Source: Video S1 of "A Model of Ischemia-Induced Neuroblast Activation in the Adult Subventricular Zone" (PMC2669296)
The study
The authors culture 400 µm coronal brain slices from 2–3 day old Wistar rat pups, containing cortex, SVZ and striatum. They use them to study the proliferation and migration of neuroblasts after oxygen/glucose deprivation, and to build a mathematical model of it.

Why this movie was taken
It is part of the basic description of the slice culture, before the deprivation experiments. It shows the SVZ region of a living culture after 10 days in vitro, at 20× magnification; no treatment is mentioned. In the brain the SVZ lies next to the ependyma, the thin, ciliated cell layer lining the lateral ventricle. The image is a single grey panel, apparently transmitted light; no fluorescent marker is mentioned. The caption gives 190 frames with 10 ms delay and a total length of 10 s; these figures do not agree, and this file has 52 frames, so the frame interval is uncertain. The clock at top left is barely legible. No scale bar is given.

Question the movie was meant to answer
Does the cultured SVZ region keep living ependymal features, and is there any movement in or around it?

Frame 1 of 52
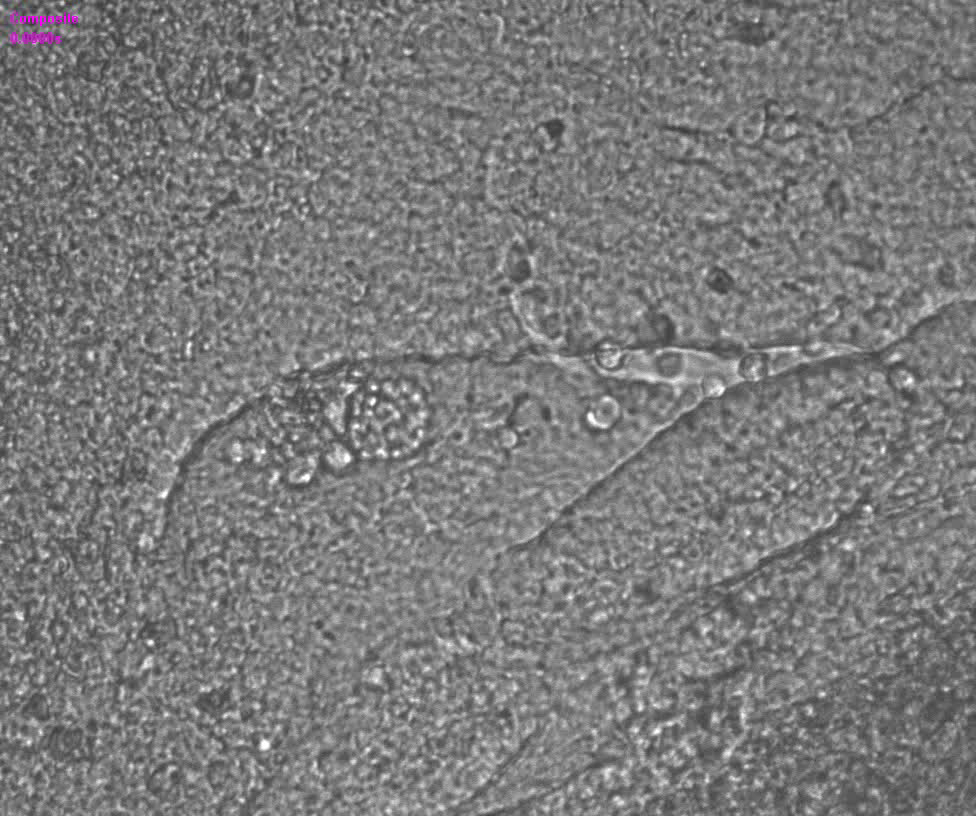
This slice keeps alive a piece of the neonatal rat brain's germinal wall. In the animal, SVZ progenitors divide beneath the ependyma and produce neuroblasts that migrate away, while ependymal cells beat tufts of motile cilia, driven by ATP-powered dynein, to move cerebrospinal fluid along the ventricle. Neuroblasts crawl over minutes to hours, whereas cilia beat many times a second, so a clip of about ten seconds can test for ciliary beating and the fluid flow it drives, but hardly for migration.

After 10 days in vitro, the tissue still has sharp internal borders. Two smooth edges converge on a narrow, clear cleft, probably a remnant of the ventricle or a fluid-filled split beside it, and the edges are where ependyma would be expected. Several round bodies sit in or against the cleft; they could be loose cells, shed ependymal cells or debris. Under the curved border lies a rounded body packed with refractile droplets, possibly a vacuolated cell or a phagocyte loaded with debris, beside a granular cluster. Contrast here comes only from differences in refractive index, so cell types cannot be assigned. No cilia are resolved, and a single frame cannot show beating; movement at these borders or of the loose bodies would be the evidence.

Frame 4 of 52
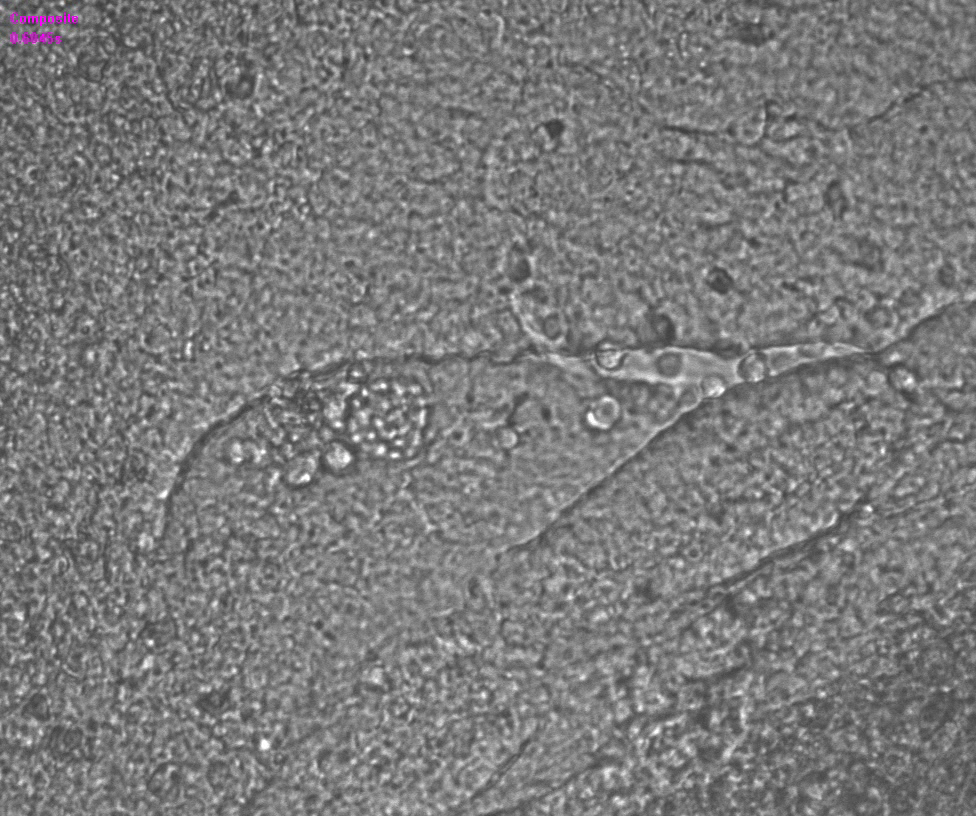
The droplet-filled body under the curved border is spinning in place. Its refractile spots keep their arrangement relative to one another, and the whole pattern turns clockwise by about 50 to 80 degrees between frames, roughly half a revolution in 0.6 s at the clock's 0.19 s per frame. Nearby cells hold still, so this is not stage drift, and a pattern that turns as one piece is neither Brownian jostling nor transport of separate vesicles.

Beating cilia are the likeliest motor: ciliated airway spheroids spin about their own axis in culture (PMC5364668). A loose ball of ependymal cells, or a ball pushed by ciliated walls, would do the same. A vacuolated cell or phagocyte now looks less likely. Sampling this sparse could hide extra turns or the opposite sense, but the spots are no more smeared at the rim than near the centre, which favours the slow reading.

A strip of tissue just below the lower border of the cleft also flickers about twice as strongly as tissue deeper in, as unresolved beating cilia might. The larger round bodies in the cleft barely move.

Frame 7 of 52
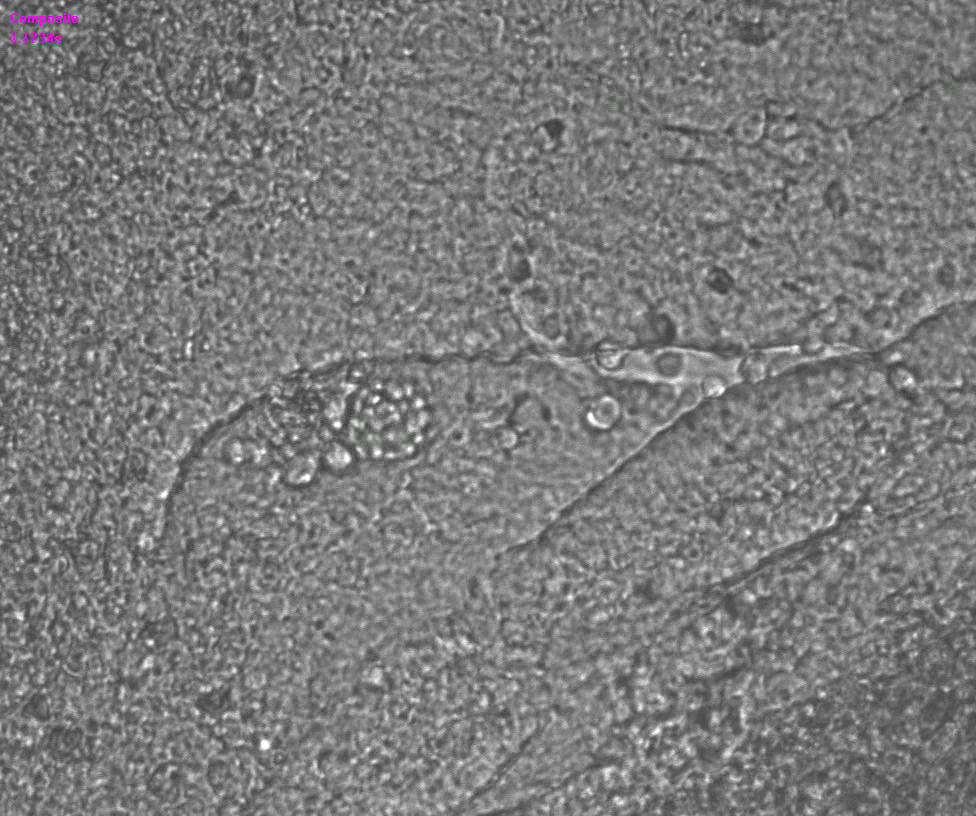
The droplet-filled body turns through about another 180 degrees over roughly 0.6 s and so completes its first revolution of the clip. Its spots return close to their starting orientation, which makes the motion a sustained rotation, as expected of an ATP-powered drive such as ciliary beating, and not a single twitch.

Each frame is close to a rotated copy of the one before. The droplets are therefore not mixing, and the same face stays toward the viewer, so the body spins about an axis near the line of sight and does not tumble. The rough rings of spots are a fixed part of its make-up, with some droplets along the rim and others around the centre.

The granular cluster and bright round cells pressed against the body stay put, so it must slip past them, probably on a thin layer of fluid. The larger bodies in the cleft keep their places and give no evidence of bulk flow.

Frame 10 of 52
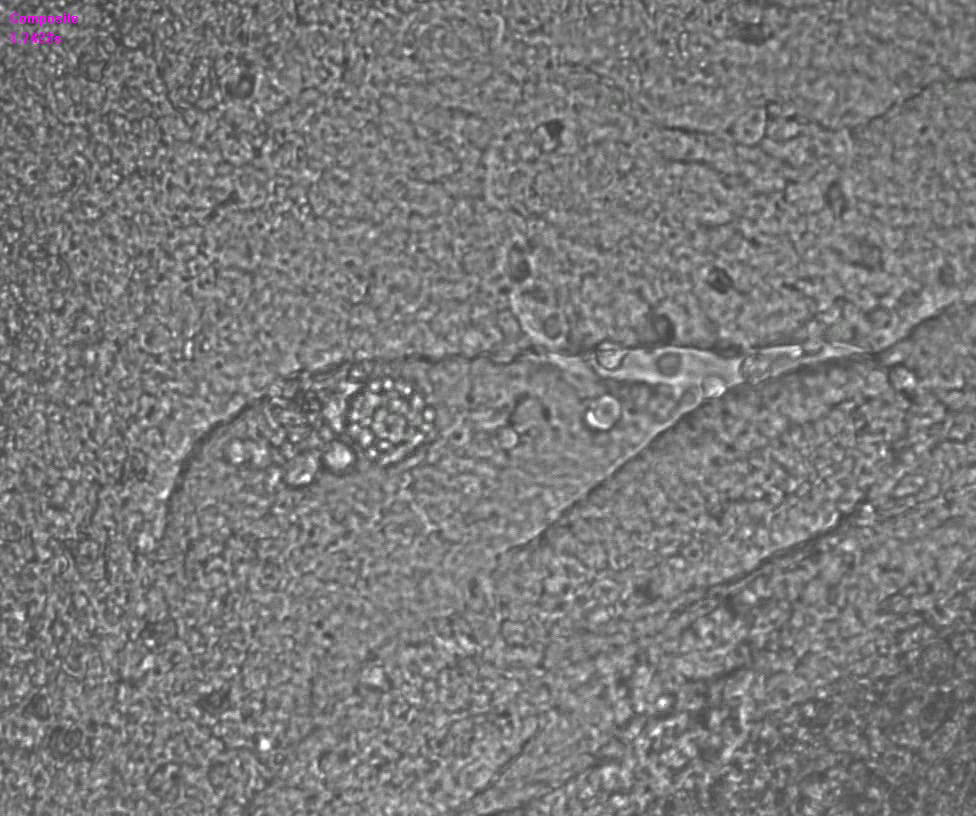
The droplet-filled body spins faster, turning about 220 degrees over roughly another 0.6 s; the last two steps, each about 83 degrees, correspond to some 1.2 revolutions per second. Its droplets keep their relative places, so the beaded rim and inner ring belong to its structure. One stretch of rim is drawn out and nearly straight. It lies along the upper free side one frame earlier and has swung to the lower free side by the current frame, together with the beads. It is therefore a flatter side of the body carried round, not droplets smeared during the exposure.

The body is about three times as wide as the round cells nearby, so a multicellular cluster is more plausible than one ordinary cell. Cilia on its surface or on surrounding ependyma probably supply the torque. The bright neighbours, tissue borders and larger bodies in the cleft hold their positions, with no visible neuroblast migration.

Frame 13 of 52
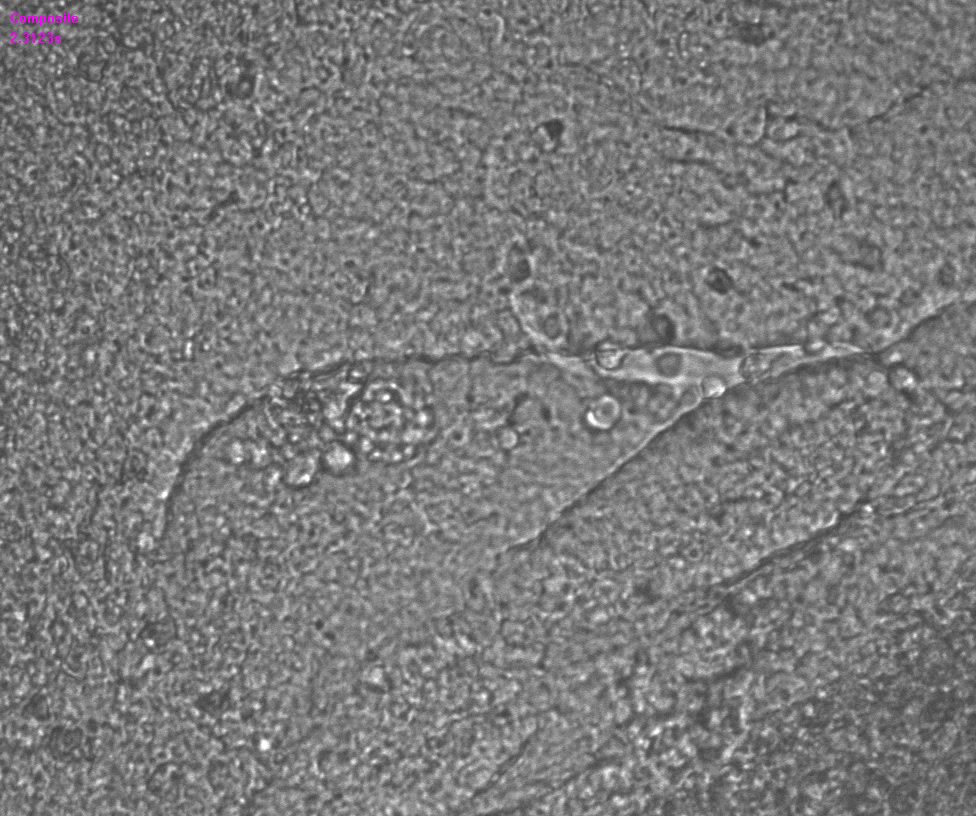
The droplet-filled body keeps spinning clockwise, turning about 165 degrees over another 0.6 s, and passes its second full revolution. Its droplets hold their places relative to one another: the current view, with a loose off-centre inner ring and patchy beads along the rim, is the same pattern turned round. This supports a rigid ball rotating nearly flat in the plane of view, and argues against droplets stirred in a pocket or a cluster tumbling to show new faces.

Rings alone would not show rotation, since droplets on the surface of any ball can look ringed in projection. The evidence is the steady turning of an uneven pattern. Ependymal cilia remain the likeliest, though unseen, source of torque.

The body stays in place and does not drag its bright neighbours, perhaps because it is trapped in a pocket with fluid around it. The larger bodies in the cleft hold position.

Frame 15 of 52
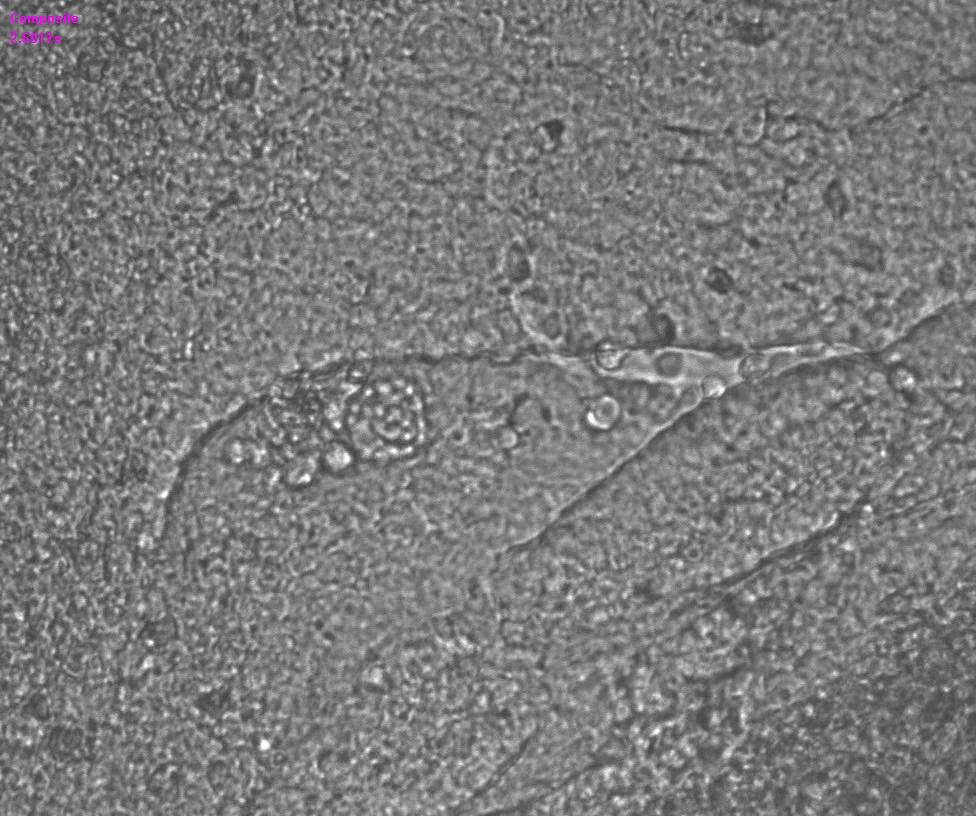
The droplet-filled body shows its true shape as it turns: it is not round but has two flatter sides that meet at a corner. Over roughly 0.4 s it rotates about 130 degrees. The corner points first to the upper free side and one frame later to the lower free side, while a nearly straight, bead-lined side swings to face away from the neighbouring cells. The droplets turn by the same angle as the outline, so this is a lumpy, fairly stiff cell cluster rotating as a whole. A soft wall pushed in by cilia would not carry its dent round with the contents.

The body does not travel, and its bright neighbours and the granular cluster stay put, so it probably turns in a tight, fluid-filled space. Ependymal cilia remain the inferred drive. The larger bodies in the cleft show no net movement.

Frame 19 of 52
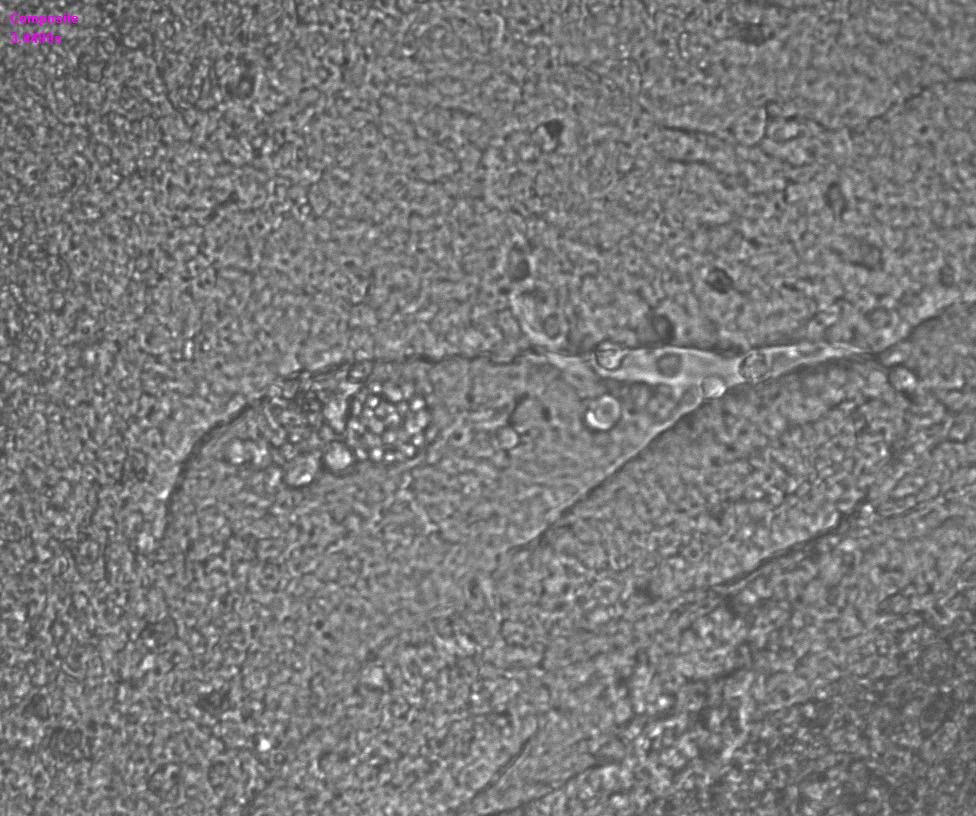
The droplet-filled body turns about 200 degrees over another 0.8 s while gradually slowing, from about 0.8 to 0.6 revolutions per second, and completes its third turn. Its squared, bead-lined side rotates round to face the neighbouring cells, which is why the free side now looks round. The torque is therefore sustained but uneven, as it could be under beating cilia or with intermittent rubbing against neighbours.

The refractile beads keep their number and arrangement, so the body makes and sheds none. Each is only about a quarter as wide as a nearby round cell, which suggests lipid droplets, vacuoles or surface blebs, not whole cells.

The round body at the narrow end of the cleft becomes more restless: its internal texture, which had changed slowly, now differs clearly from frame to frame while the body stays in place. Fluid or cilia may be rocking it, or its contents may be moving. The larger bodies in the wide part of the cleft hold still, and no neuroblast visibly migrates.

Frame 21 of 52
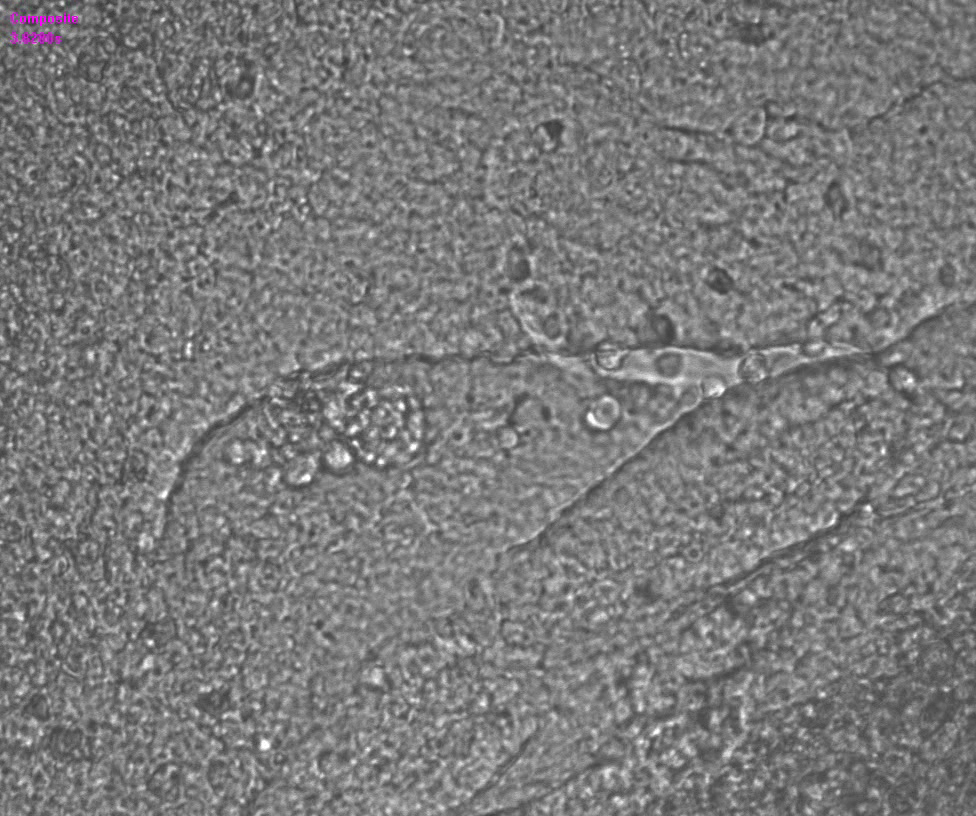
The droplet-filled body reaches the slowest stretch of its spin so far, turning only about 70 degrees over 0.4 s, or half a revolution per second. The straight, bead-lined edge now on its free side is the second of its two flat sides, in nearly the pose it held one turn earlier. It is not the side that faced this way about 1.2 s ago, so that interval does not measure the turn. The droplets have not regrouped; they are the same set seen further round, although the match is poorer here and the body may be tilting slightly.

Slowing without stopping suggests that the driving force or the friction around the body varies. Contact with the bright cells on its other side could provide that friction, although they hold still. The cleft edges and larger round bodies also stay put, while the body at the narrow end keeps changing texture in place. Motile ependymal cilia remain the likely motor.

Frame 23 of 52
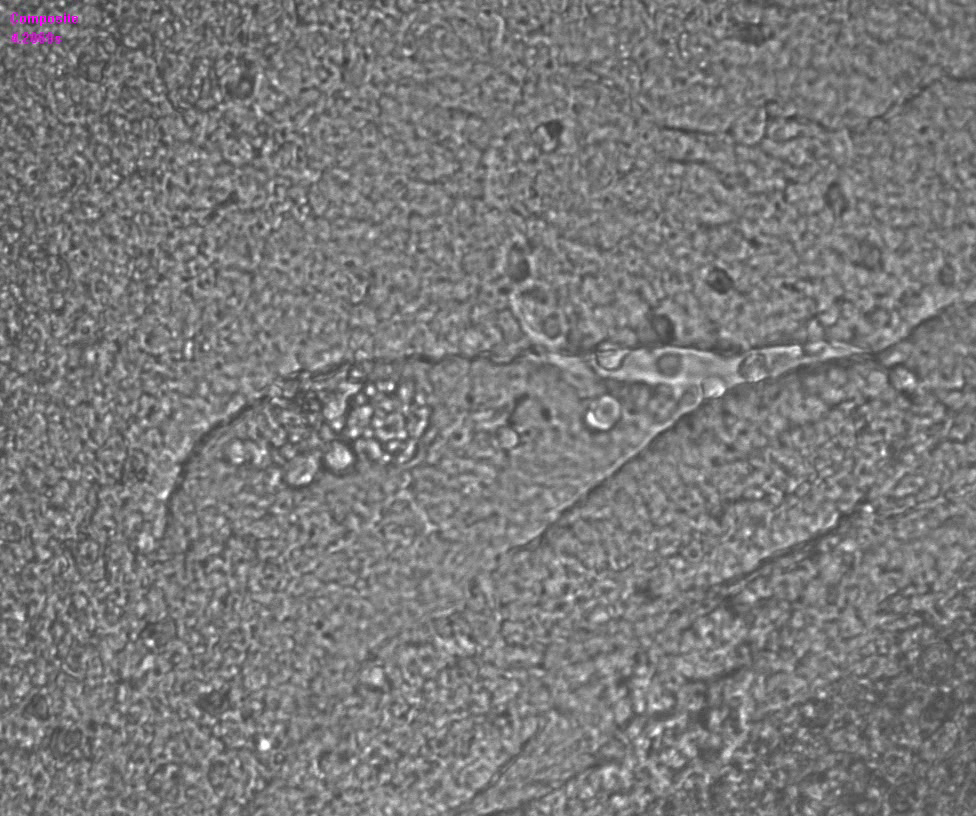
The droplet-filled body picks up speed again, turning about 125 degrees over 0.4 s. Its outline changes because different parts pass the free side: the corner between its two flat sides first points outward, making the edge look rounded and slightly pointed, and then the longer flat side swings past, making it steeper and squarer. The droplets rotate with the outline and none is lost, so a lumpy cluster turning as a whole explains the view without any dent or release of a soft wall.

Two flat sides also explain why a squarish profile comes back sooner than one full revolution. Beating ependymal cilia could supply the torque, either on the cluster or around it, but they remain unresolved.

The bright round cells beside the body keep their places, so little of the force reaches them. The larger bodies in the cleft stay put, and at its narrow end the restless body continues to change texture in place.

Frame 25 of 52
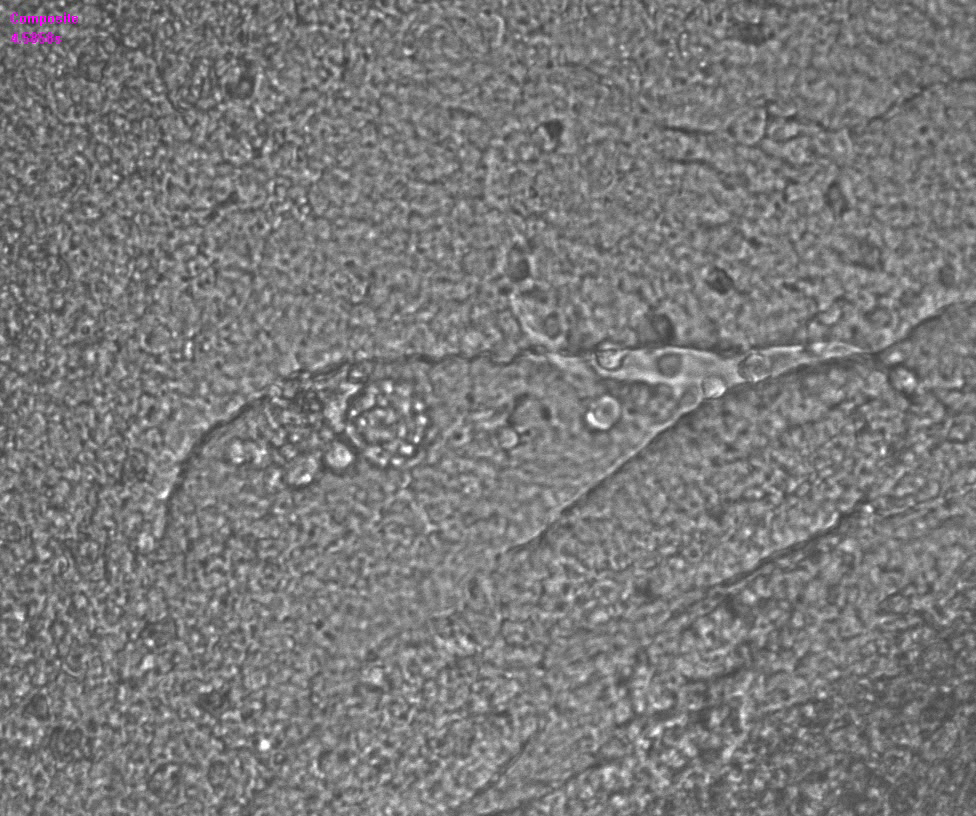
The droplet-filled body turns about another 110 degrees over 0.4 s, and its smooth flat side passes along the lower margin. The curved line seen there for one frame is this side of the body, which had faced the free side one frame earlier and has moved on toward the neighbouring cells by the current frame. The beads travel with it through the same angle, so the line is not the wall of a pocket, nor droplets smeared along the rim. A cell border or membrane on the cluster would look like this.

As its rounder sides come to face outward, the body again looks nearly circular.

At the narrow end of the cleft a small bright particle shows up displaced toward the opposite wall for a frame. It shifts by no more than about half a round cell's width and is back in place in the next frame, so something jostles it locally without carrying it along the cleft. The larger bodies hold position.

